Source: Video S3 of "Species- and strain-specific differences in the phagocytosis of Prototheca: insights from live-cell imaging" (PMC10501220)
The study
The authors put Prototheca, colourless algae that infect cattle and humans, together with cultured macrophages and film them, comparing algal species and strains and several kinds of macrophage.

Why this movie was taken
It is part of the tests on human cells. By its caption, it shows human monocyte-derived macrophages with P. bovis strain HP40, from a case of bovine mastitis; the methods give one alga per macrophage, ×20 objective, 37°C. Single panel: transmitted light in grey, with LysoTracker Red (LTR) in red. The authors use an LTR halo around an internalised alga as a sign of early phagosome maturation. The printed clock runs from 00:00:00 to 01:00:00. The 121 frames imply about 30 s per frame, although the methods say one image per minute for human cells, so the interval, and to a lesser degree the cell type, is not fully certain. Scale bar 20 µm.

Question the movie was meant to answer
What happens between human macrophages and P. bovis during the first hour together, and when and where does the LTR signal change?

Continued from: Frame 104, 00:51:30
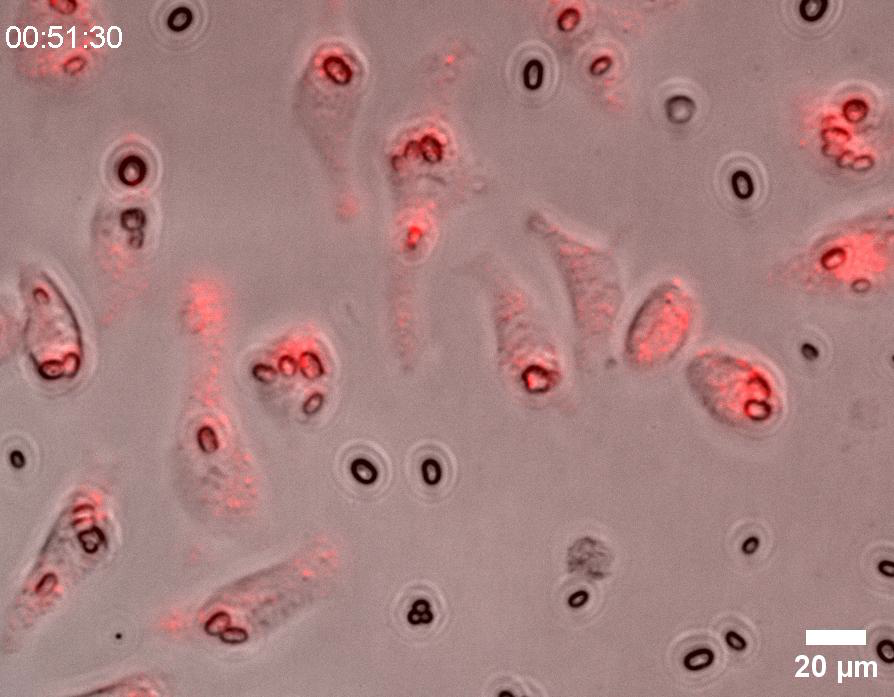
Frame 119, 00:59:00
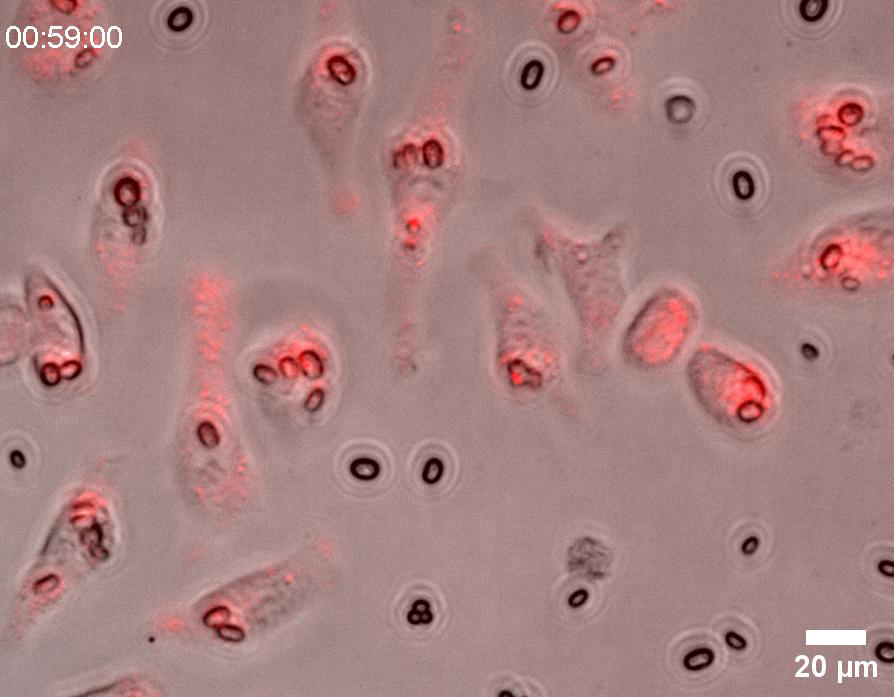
The macrophages are still able to engulf prey at the end of the hour, even with earlier algae on board. The cell with the two-lobed body draws its tethered alga in steadily by another 7 µm, until it lies against that body, and by about 58:00 the alga's separate halo merges into the cell's outline. This fits actin-driven wrapping after traction, though sealing is unseen. LTR builds up beside this alga before enclosure looks complete. By 59:00 weak signal lies around it, strongest as vesicle-like spots along one side, so acidic vesicles probably gather at the closing cup and early LTR need not mean an acidic phagosome.

Maturation continues unevenly. LTR gathers into a crescent along the compact macrophage's first alga and surrounds the partner, probably acidic vesicles delivered to both phagosomes. The ruffling macrophage's algae loosen by 53:00 but keep their LTR. Within 30 s, between 52:00 and 52:30, the lower-left cluster's lobed wall opens and it becomes two unequal, paler compartments, still with little LTR. A sporangium or daughter-cell group coming apart is possible, as is a tumble.

From 54:00 a neighbouring cell broadens into a two-horned front, and the upper central cell extends an LTR-bearing process; neither reaches an alga. Many free algae remain, and no macrophage visibly bursts.

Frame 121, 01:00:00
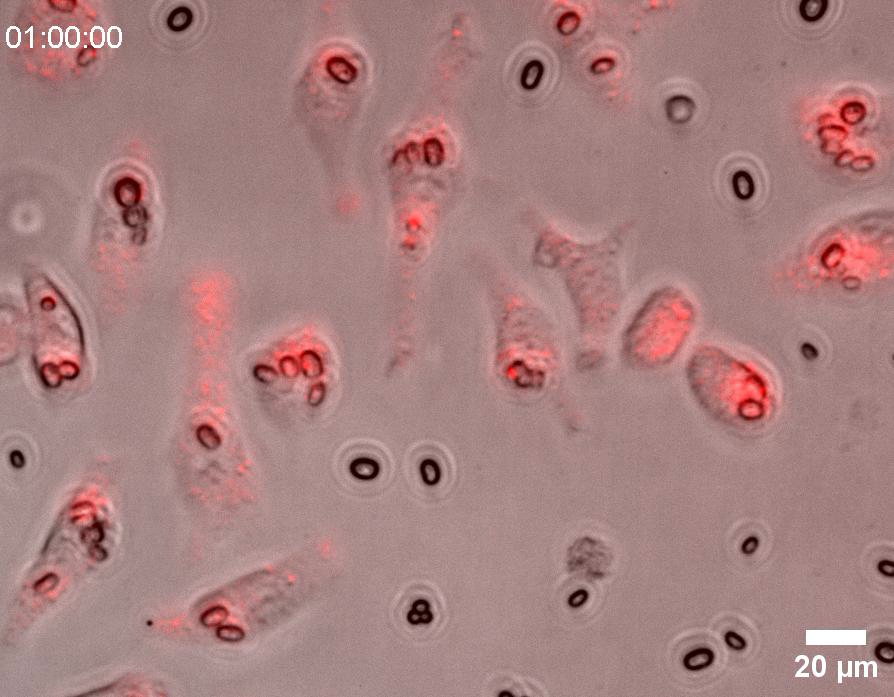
The macrophages end the hour in the same mixed state. They capture nothing new in this last minute, and captured algae keep their LTR patterns. The alga enclosed around 58:00 beside the two-lobed body still has weak, lopsided LTR, strongest in spots along one side. The film stops too early to tell whether these vesicles are fusing with its phagosome.

Only actin-driven edge activity, probably ruffling, clearly changes. The two-horned cell folds one horn into a knob while the other thins, and raises a dark ridge at its opposite end by 59:30 that is rounded by 01:00:00. No alga arrives there. The upper central cell briefly shows a thin fold at its upper tip.

Over the hour, macrophages repeatedly pulled in and apparently engulfed algae. LTR then gathered around individual algae after minutes, tens of minutes or not clearly at all. Part of the rise before about 20:00 was shared by a macrophage with no visible alga, so it is the local halos, rather than overall brightness, that support early phagosome acidification on separate schedules. The movie shows neither sealing nor killing. Many algae remain free, and no visible macrophage bursts.

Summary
The macrophages catch algae by contact, pull them inward (probably by actin-driven retraction), enclose them, and then gather acidic, LTR-accumulating compartments around them. Some algae were already on or in cells at 00:00. Others settled nearby or were reeled in, most actively before 16:30. The upper-left macrophage gives the fastest sequence: it took an alga at its tip around 08:00, and LTR surrounded it by 10:30. The compact macrophage reached its first alga by 06:00, brought it within its outline by 09:30, and showed LTR around it at 16:30. It pulled in the neighbouring alga by 27:00.

From about 16:30 to 44:00, processing dominated, on different schedules for different algae. The leftmost macrophage's two lower algae gained LTR only from about 24:00, and the ruffling central macrophage's two algae, held since 00:00 and 27:00, only from about 46:00. Capture continued late, with one cell enclosing another alga by about 58:00.

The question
The movie answers this partly. It shows clearly that macrophages repeatedly capture and apparently engulf *P. bovis*, and that LTR concentrates around many captured algae but not around free, untouched ones. The early signal is scattered or one-sided (00:00–06:00). Close outlines are common by 23:30 and persist at 44:00 and 01:00:00. The lag after apparent enclosure was about 2–3 min in the upper-left cell and roughly 7 min in the compact cell, but tens of minutes or indefinite elsewhere. In mouse macrophages, halos around yeasts followed engulfment by a median of 2–4 min, and times varied up to 29-fold between fungi (PMC9589029).

Transmitted light does not show sealing, so these lags are approximate. LTR also rose about 3.5-fold in a macrophage with no visible alga, mostly before 20:00, so early brightening alone does not report phagosome acidification. Vesicles clustered alongside an alga can resemble a partial halo, as at the last capture, where LTR built up before enclosure looked complete. Algal killing, survival after the first hour and macrophage death are not resolved. No visible macrophage bursts.

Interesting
1. Two lobed algal bodies open abruptly while held by macrophages, each within 30 s (20:30–21:00 above the leftmost cell; 52:00–52:30 at lower left), and both carry little LTR by the end. The lower-left cluster stays without a clear halo while LTR marks two other algae in the same cell. Splitting of a sporangium or daughter-cell group is possible, and large or multi-celled prey may delay sealing or acidification. I am confident of the shape changes and the LTR difference but unsure of their cause; a tumble could mimic opening. A cell-wall stain, an outside-only algal stain and a ratiometric pH probe would separate these possibilities.

2. The oval macrophage beside the compact one brightens steadily with no visible alga, and a companion film of mouse macrophages with the same alga and dye shows a similar early rise. Dye loading is the simplest explanation, with focus or a general lysosomal response as alternatives, so whole-cell brightness is a poor measure of phagosome maturation. I am confident of the rise. Alga-free wells and fully preloaded dye would test it.

3. Macrophages pull in algae from several micrometres away, yet leave others free nearby for the hour. Capture may depend on chance contact by thin processes more than on chasing. I am moderately confident. Imaging labelled actin and membrane, tracking cells relative to algae, and inhibiting actin would test it.

